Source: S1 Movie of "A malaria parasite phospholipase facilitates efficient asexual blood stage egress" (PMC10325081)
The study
The authors look for molecules that act on membranes when blood-stage Plasmodium falciparum parasites leave (egress from) human red blood cells (RBCs). Here they test two perforin-like proteins, PPLP1 and PPLP2, together.

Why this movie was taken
It compares two populations of mature PPLP1:loxNint/PPLP2:loxPint schizonts in one chamber at 37°C, after washing off an egress-blocking inhibitor. In this line pplp1 was already disrupted by a design error; rapamycin (RAP) also excises the pplp2 MACPF domain, giving double-null parasites. The text and caption indicate that mock-treated parasites carry the blue DNA stain (called DAPI; the general methods say Hoechst and alternate the stained group). Green is fluorescent phalloidin in the medium, which binds F-actin in the RBC cytoskeleton if it can enter the cell. Left: transmitted light (apparently DIC) with blue; right: green and blue, same field. Printed clock 0 to 480 s, 97 frames, about 5 s apart. Scale bar given as 5 µm, though it looks long relative to the cells. Methods mention E64 for phalloidin imaging; its use here is unclear.

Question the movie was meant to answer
Do RAP- and mock-treated schizonts differ in phalloidin labelling of the RBC, or in egress?

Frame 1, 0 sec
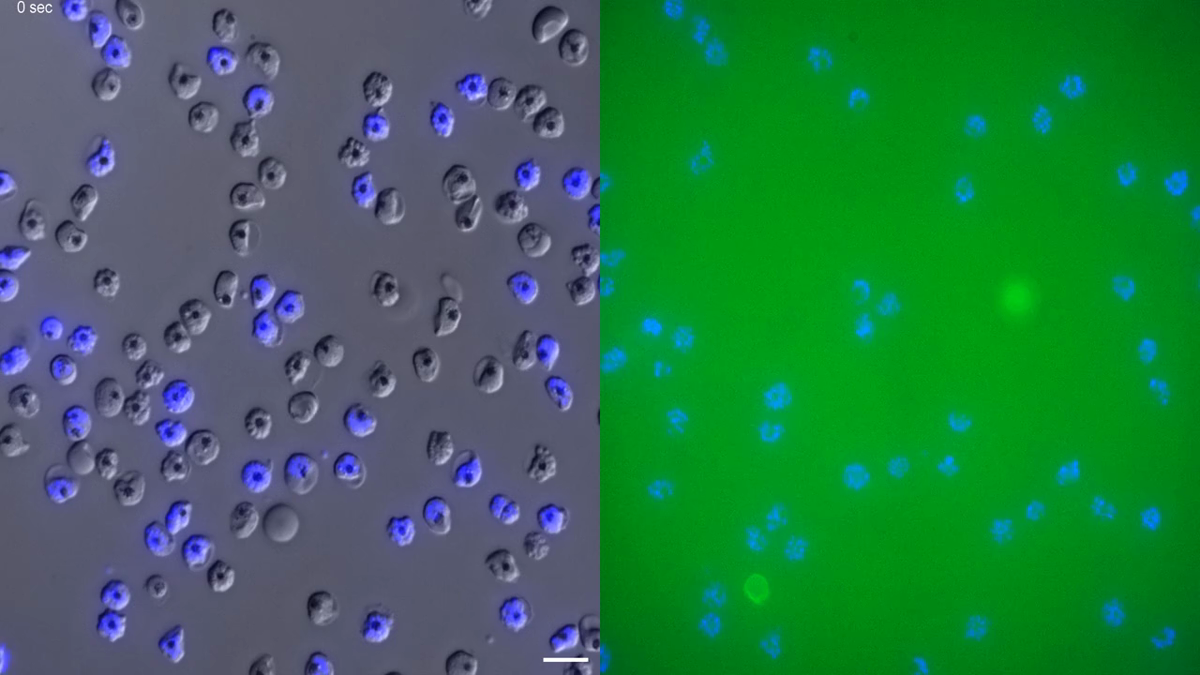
Each infected cell is a parasite nested in its host: daughter merozoites surround a residual body of haemozoin, enclosed by the parasitophorous vacuole membrane, then by the RBC membrane and its spectrin-actin skeleton. In normal egress, known from other work, the kinase PKG triggers release of the protease SUB1 into the vacuole. The vacuole membrane breaks, the RBC membrane becomes leaky, and skeleton cleavage, helped by SERA6, lets it rupture. Phalloidin tests the leak step, since it can label the short actin filaments under the RBC membrane only after getting inside. The experiment asks whether leakage or rupture needs PPLP2 when PPLP1 is already missing. The stained, apparently mock-treated cells therefore lack PPLP1 too and are not wild type.

At clock zero both populations are mature and almost all are still closed. Dark haemozoin marks most cells, and DNA signal forms clumps or crescents around it, as expected of segmented schizonts. Phalloidin fills the medium but outlines only one small RBC, without DNA stain. It was already permeable, perhaps through damage or early egress, so it says nothing yet about genotype. A second, diffuse glow is probably an out-of-focus labelled cell or ghost. A few smooth RBCs without pigment look uninfected.

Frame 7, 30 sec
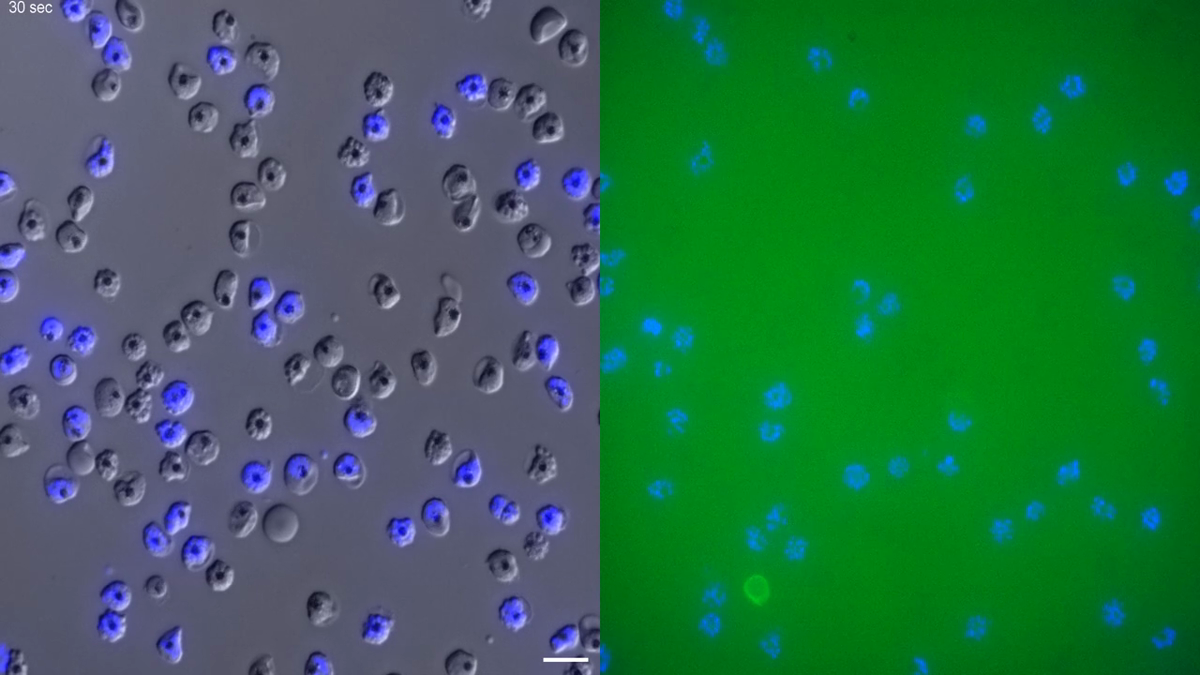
Neither population has begun visible egress. The segmented schizonts keep their merozoites packed around haemozoin, with no burst of scattering merozoites among the DNA-stained or unstained cells. PKG signalling may already be restarting after washout, but vacuole breakdown and protease activity inside closed cells cannot be read here.

Host membranes also still exclude phalloidin almost everywhere, so there is no difference in leakiness between the groups yet. A trace of haze beside one stained schizont is too faint to call labelling. The small RBC that was already labelled keeps a steady rim without rupturing, so its skeleton is accessible but still holds together; whether egress or damage opened it remains unknown.

The diffuse glow was indeed a labelled cell or ghost. It drifted across the chamber, came into focus as a ring at about 10 seconds and left the field. Its loss is therefore not fading label or rupture, and the slight overall dimming of phalloidin is probably bleaching.

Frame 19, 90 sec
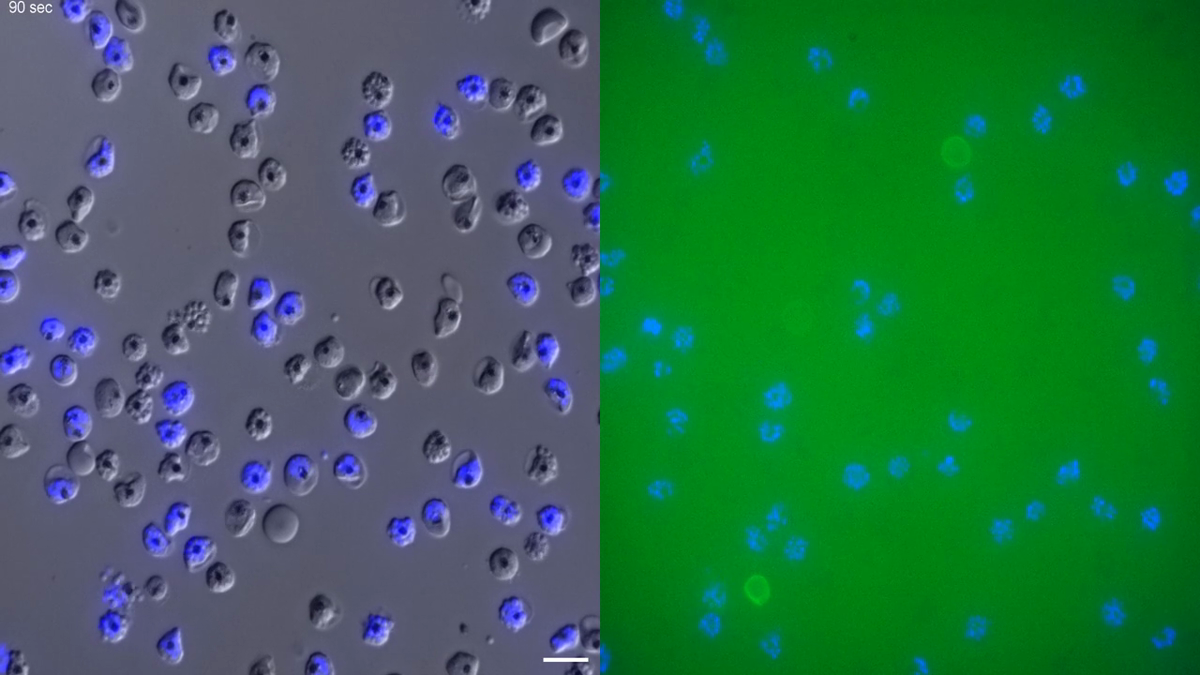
Egress has begun in both populations. One unstained, presumably RAP-treated, schizont is caught at the leak step: phalloidin appears around it at about 50 seconds and strengthens into a ring by 90. Its merozoites stay clustered in a rounder, flower-like cell, so the membrane has already admitted phalloidin for some 40 seconds without rupturing. If the staining key is right, this RBC became leaky without PPLP1 or the PPLP2 MACPF domain. The rounding probably reflects vacuole breakdown or swelling, neither of which is directly visible.

A stained schizont goes from compact to scattered between about 75 and 90 seconds, leaving only a phalloidin haze and no clear rim. A second unstained schizont, left of centre, loosens abruptly into a flower at about 85 and carries a faint ring at 90, its merozoites still held together; a third, beside the first, has just loosened. Known work attributes the final bursting to skeleton cleavage; strong labelling may need more time than the stained cell allowed. So few cells cannot compare genotypes.

The earlier haze beside a stained schizont has gone, so it was not leakage there.

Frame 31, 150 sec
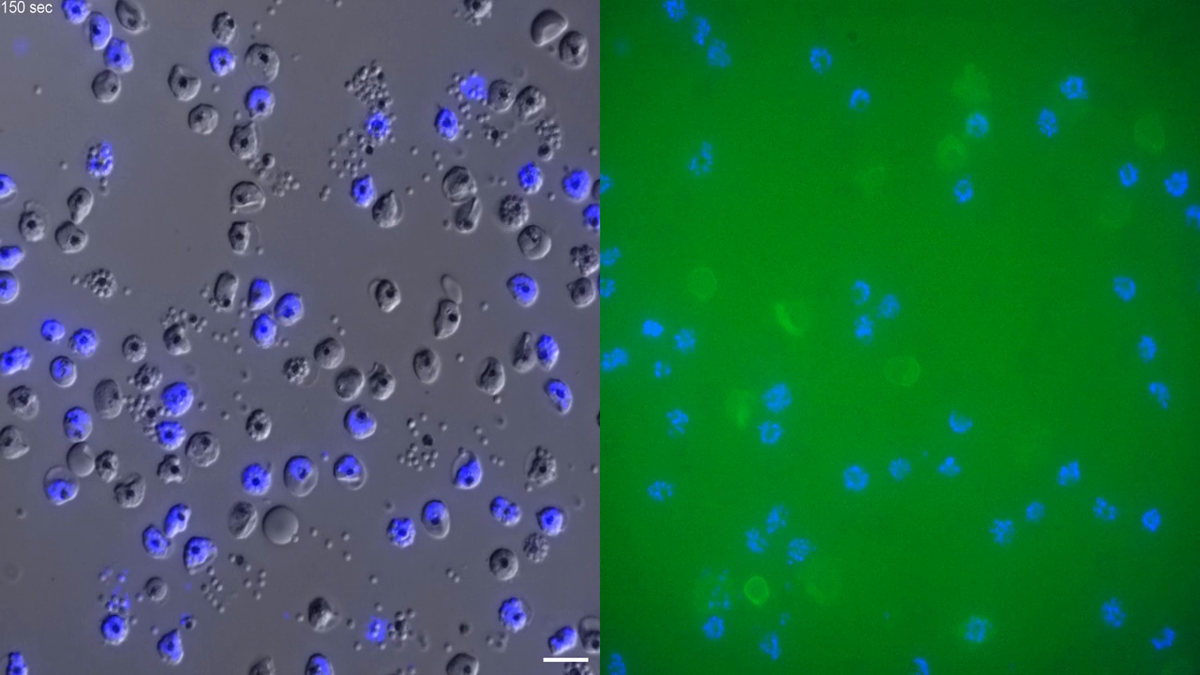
Egress is now spreading through both populations, and loss of PPLP2 on top of PPLP1 clearly does not prevent it. The unstained RBC that became leaky at about 50 seconds burst by roughly 110 to 120, about a minute later. Its unstained neighbour opened only 10 to 20 seconds after its first faint label. Several more unstained schizonts scatter merozoites, while others admit phalloidin by 140 and still hold their merozoites in a flower at 150.

Phalloidin stays on the emptied RBC remnants as patches. The flower with a faint ring at 90 seconds burst at about 100 and folded at once into a brighter strip, so actin-bearing membrane persists after rupture and label keeps binding, perhaps as the membrane curls.

Stained, presumably mock-treated, schizonts take the same steps. One near the bottom loosens at about 120 seconds, gains a phalloidin halo by 130 and scatters by 150, leaving a labelled remnant; another, beside the first leaky cell, has a halo from about 130 and then a folded remnant. About 4 stained and 11 unstained hosts are labelled by 150. Unstained cells lead so far, but the label itself looks alike, and the difference in number could reflect timing, or the dye and its excitation light, rather than genotype.

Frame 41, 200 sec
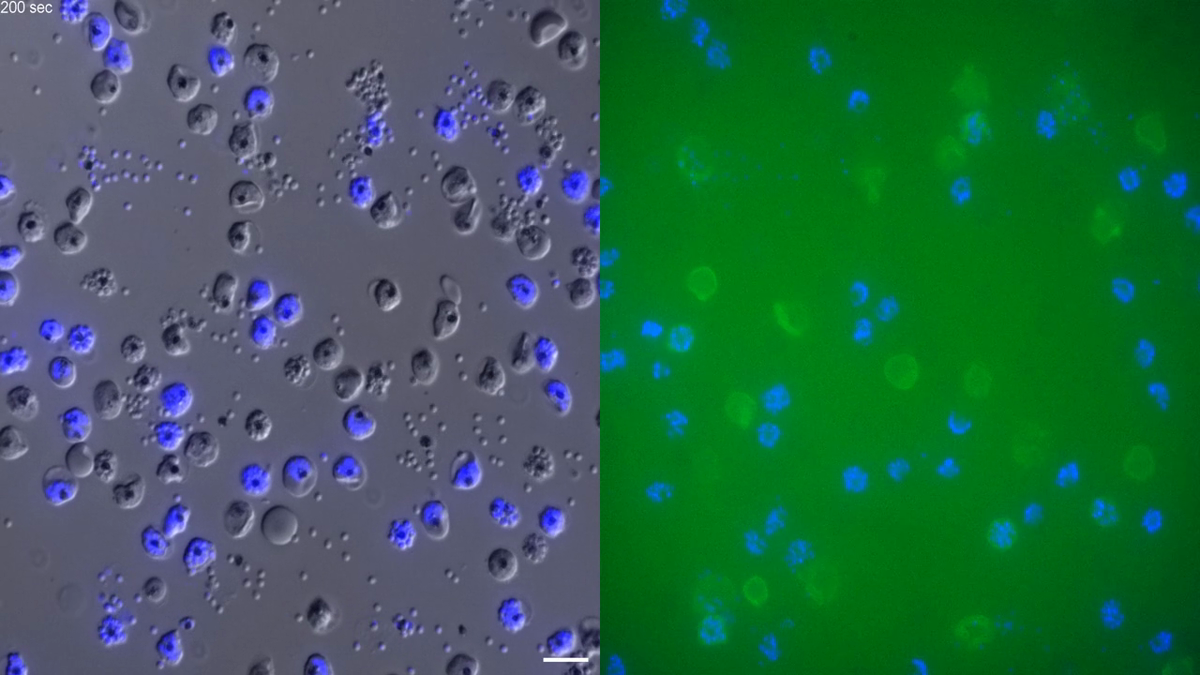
Egress keeps spreading through both populations, and many more RBCs around stained parasites now let phalloidin in. Several stained schizonts have become flower-like clusters with phalloidin halos at 200 seconds, and others have scattered stained merozoites beside labelled RBC remnants. One of these, in the upper left, loosens at about 150, gathers label from about 155 to 165 and has dispersed by 200. The DNA image refreshes only at 200 in this interval, so the steps between are dated by transmitted light and phalloidin.

Unstained cells continue the same sequence. One flower beneath a faint phalloidin ring bursts at about 155, leaving a folded, labelled remnant. Another rounds into a flower by about 175, gains a ring by about 185 and looks looser at 200. A third, labelled at 150, still holds its merozoites 50 seconds later, so the leak-to-rupture delay varies widely, perhaps with how fast the skeleton is cleaved.

Nothing here suggests that losing PPLP2 as well as PPLP1 blocks leakage or rupture; many schizonts of both groups remain closed.

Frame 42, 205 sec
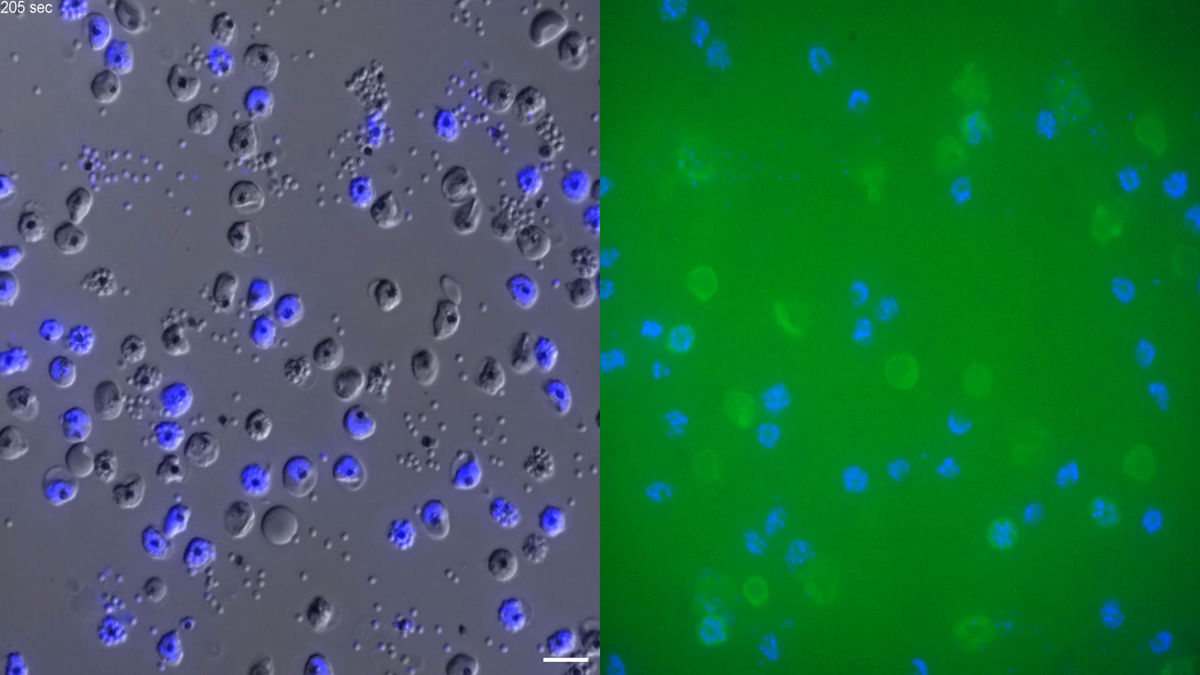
Egress moves forward by single steps in both populations over these five seconds, with no clear new rupture. Near the top of the field, one stained, presumably mock-treated schizont changes from a compact cell to a flower-like cluster, with no phalloidin halo yet. Its merozoites have probably loosened as the vacuole broke down. Whether the RBC membrane is still sealed cannot be told from one frame, because phalloidin needs time to bind enough actin to show; in other work label entry coincides with vacuole rupture (PMC5500368).

Among unstained cells, a flower at the right edge gains a very faint ring, consistent with the start of leakage, and another, left of centre, has a clearer rim than before. Both are weak enough to need confirmation, because the phalloidin background also brightens slightly.

The two haloed stained clusters low in the field still hold their merozoites, so leakage does not bring immediate rupture in the stained group either.

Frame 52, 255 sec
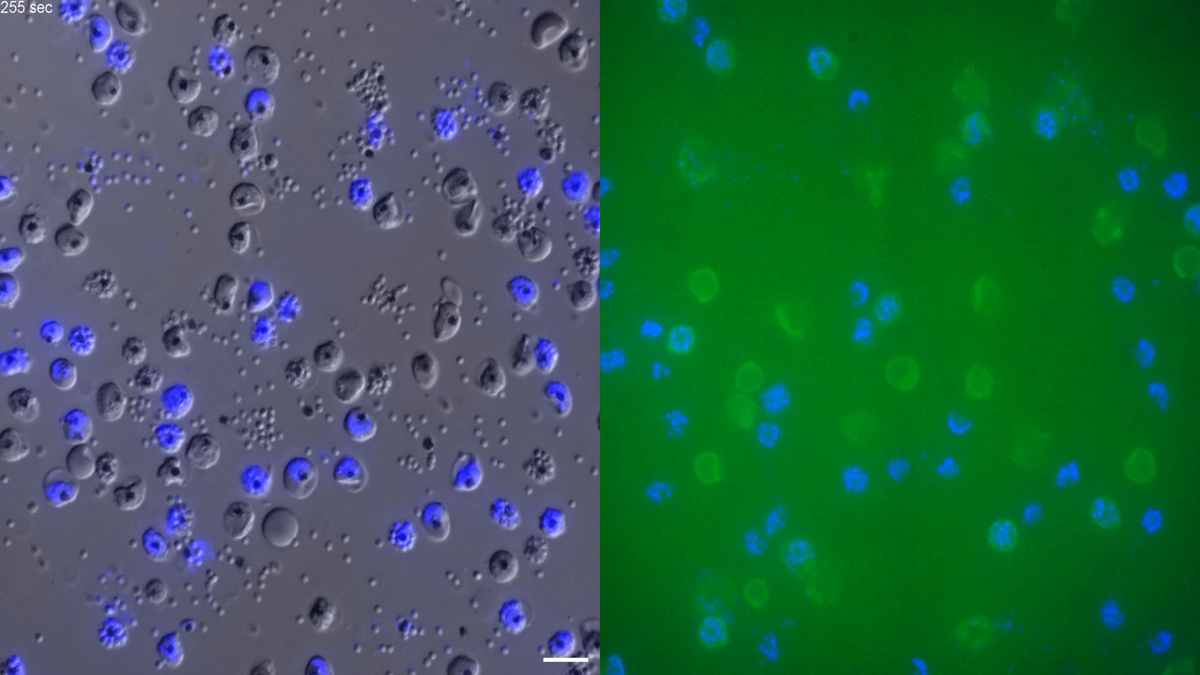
Both populations keep working through the same sequence, and stained, presumably mock-treated, cells supply most of the new leaks: about six stained hosts begin to label, against three unstained. The stained schizont that was a flower without label at 205 seconds has a halo by about 215. Another, in a central trio, loosens at about 215 and has a halo by about 230. Label rises within seconds of merozoite loosening, with no sign that this differs between groups, so the host membrane probably opens almost as soon as the vacuole breaks down.

The last step varies most. A stained schizont low in the field loosens at about 210 and has scattered by 220, before its label becomes more than haze. One unstained schizont shows its first faint ring at about 215 and has dispersed its merozoites by about 230, leaving a folded, increasingly labelled remnant. Another bursts at about 235, with haze appearing only around that time. Yet several labelled flowers of both kinds still hold their merozoites, and the doubtful ring at the right edge is now clear leakage. Skeleton cleavage probably sets this delay; any E64 present has not prevented rupture. Losing PPLP2 as well still blocks neither step.

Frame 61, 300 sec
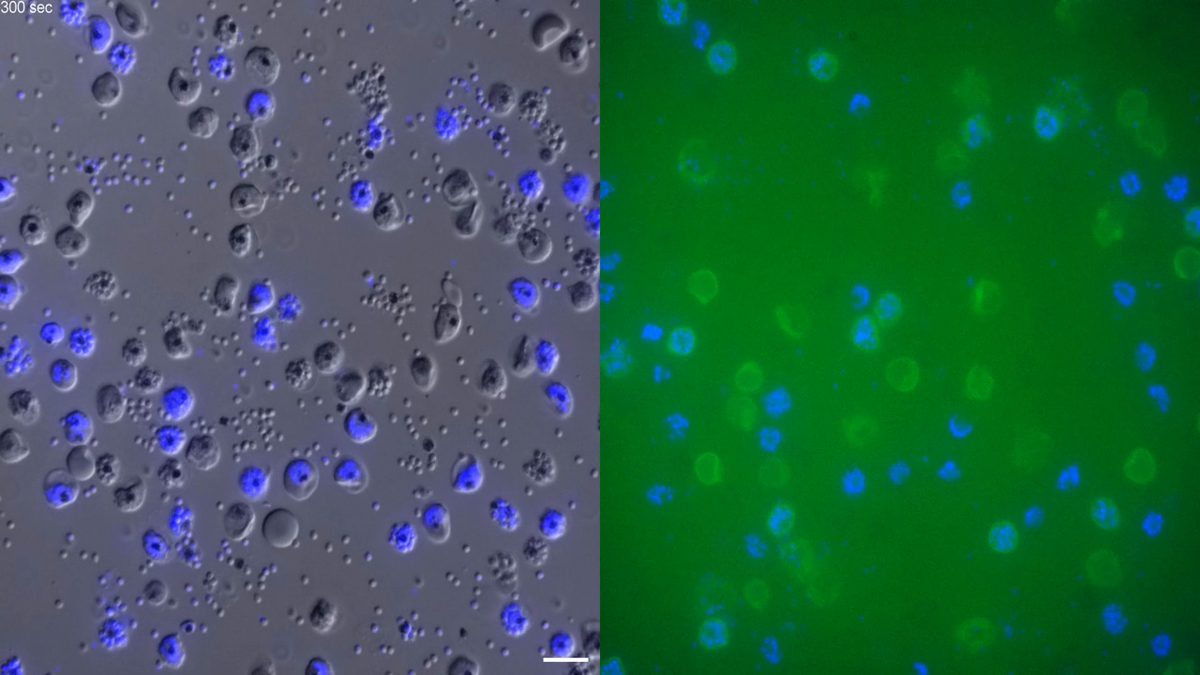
Leakage is advancing without rupture, and it recruits cells from both groups. Among stained, presumably mock-treated, parasites, another member of the central trio and one in the lower cluster loosen at about 255 seconds and gain phalloidin halos over the next 10 to 15. A stained schizont at the left edge loosens at about 270 and is a spread, haloed flower at 300.

Unstained cells take the same steps. One compact schizont rounds into a flower at about 280 and has a faint ring by 290. Another, lower right, turns from a smooth round cell into a flower at about 270 and its label starts to rise in the same few seconds, so vacuole loosening and leakage are nearly simultaneous there.

Older labelled flowers, stained and unstained, still hold their merozoites, and no RBC clearly bursts in these 45 seconds. Their skeletons probably remain uncleaved; E64, if present, could contribute. The stained cell low in the field that had already scattered now carries a stronger labelled remnant. Many schizonts remain closed, and neither step looks dependent on PPLP2 here.

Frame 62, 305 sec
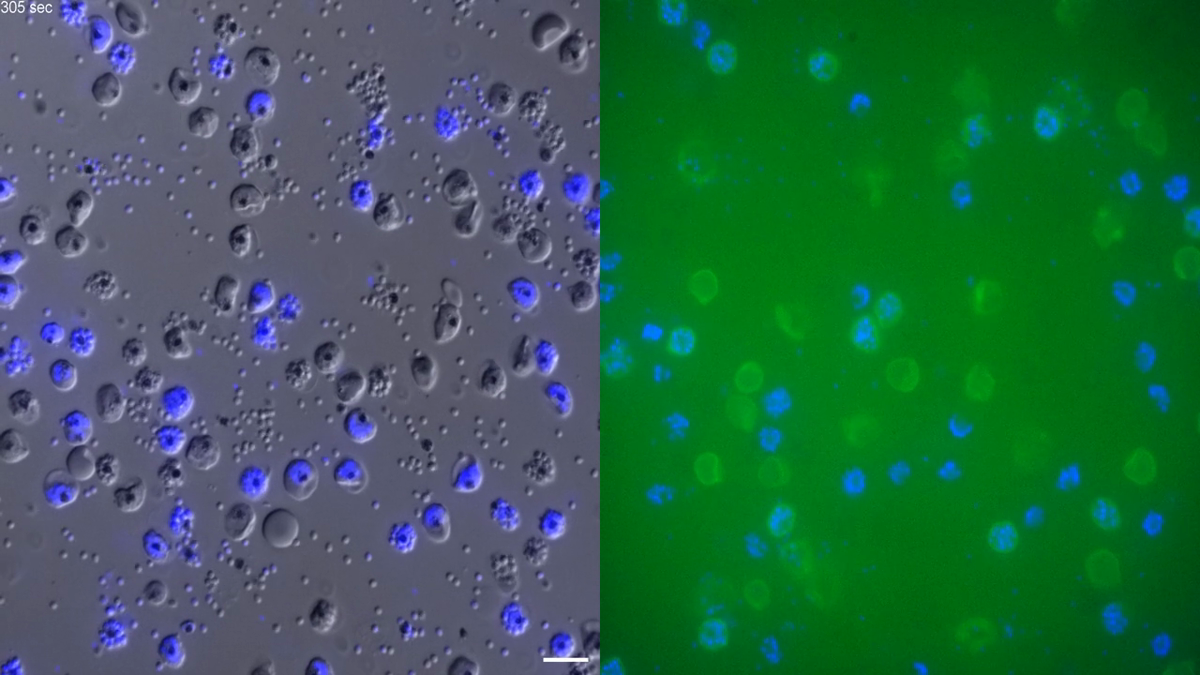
Each population takes one small early step in these five seconds, and no RBC ruptures. Near the top of the field, an unstained, presumably RAP-treated, schizont rearranges from a compact cell into separate merozoites around its haemozoin, and a very faint phalloidin ring appears at once. In the lower right, a stained, presumably mock-treated, schizont that has just loosened shows its first faint halo. Vacuole breakdown and opening of the host membrane therefore fall within seconds of each other in both groups. The slightly brighter phalloidin background is shared across the medium, so it does not itself indicate leakage.

Elsewhere the leaky state persists. The stained pair in the central trio and the two haloed stained cells lower right keep their merozoites inside labelled RBCs, as do several unstained flowers. Phalloidin can reach the actin of these hosts, yet their skeletons still confine the parasites, probably because cleavage is incomplete. Nearby stained schizonts with compact crescents of DNA and no halo have RBC membranes that still exclude phalloidin, which fits each schizont running its own egress timer after washout.

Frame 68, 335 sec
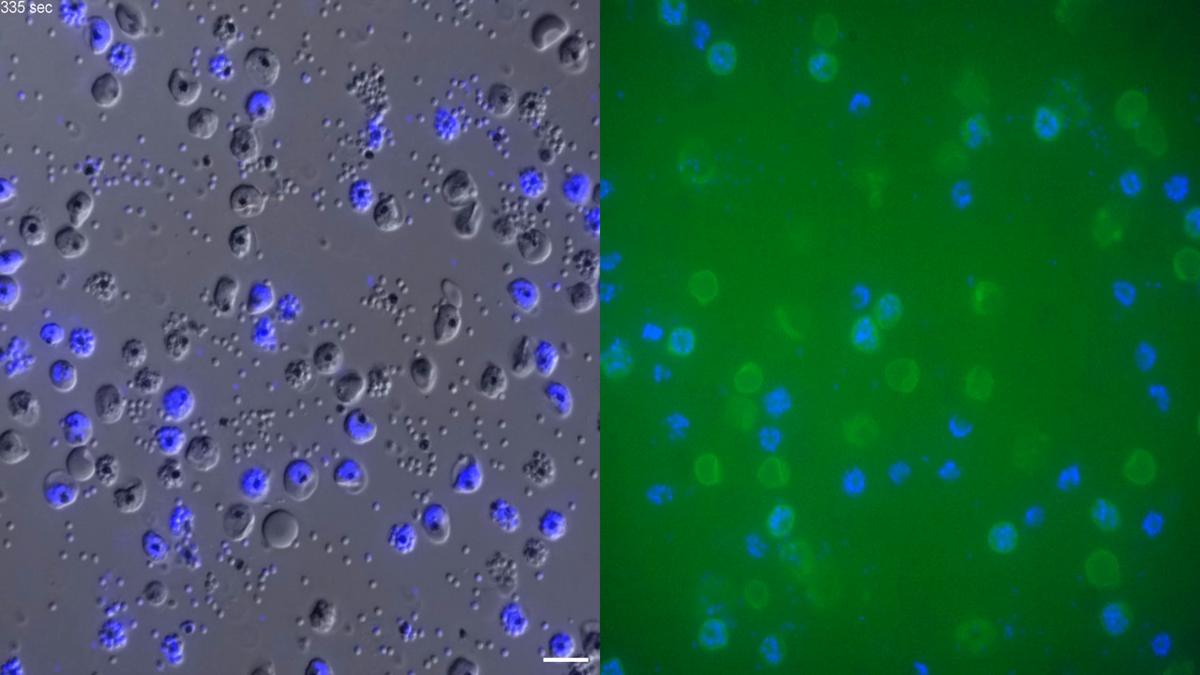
Both populations are taking early steps, vacuole loosening and membrane leakage, while rupture stays slow. Near the top of the field, the unstained, presumably RAP-treated, schizont that had just loosened at 305 seconds with a barely visible ring now carries a clear one. A second unstained cell, beside a folded remnant in the left half, loosens at about 330 and has only a doubtful ring at 335. A third, lower left, has a stronger rim, probably because phalloidin is still binding newly accessible actin.

Stained, presumably mock-treated, schizonts do the same. One near the bottom loosens at about 315 to 320 and is gaining a halo by 325 to 335, one upper right loosens at about 325 and has a weak halo by 335, and the lower-right cell first labelled near 305 brightens. In transmitted light and phalloidin the two groups follow the same course, although the DNA image has not refreshed.

Most labelled flowers in both groups still hold their merozoites, consistent with skeleton cleavage, or any E64 present, limiting the final step. Leakage still proceeds without PPLP1 and the PPLP2 MACPF domain.

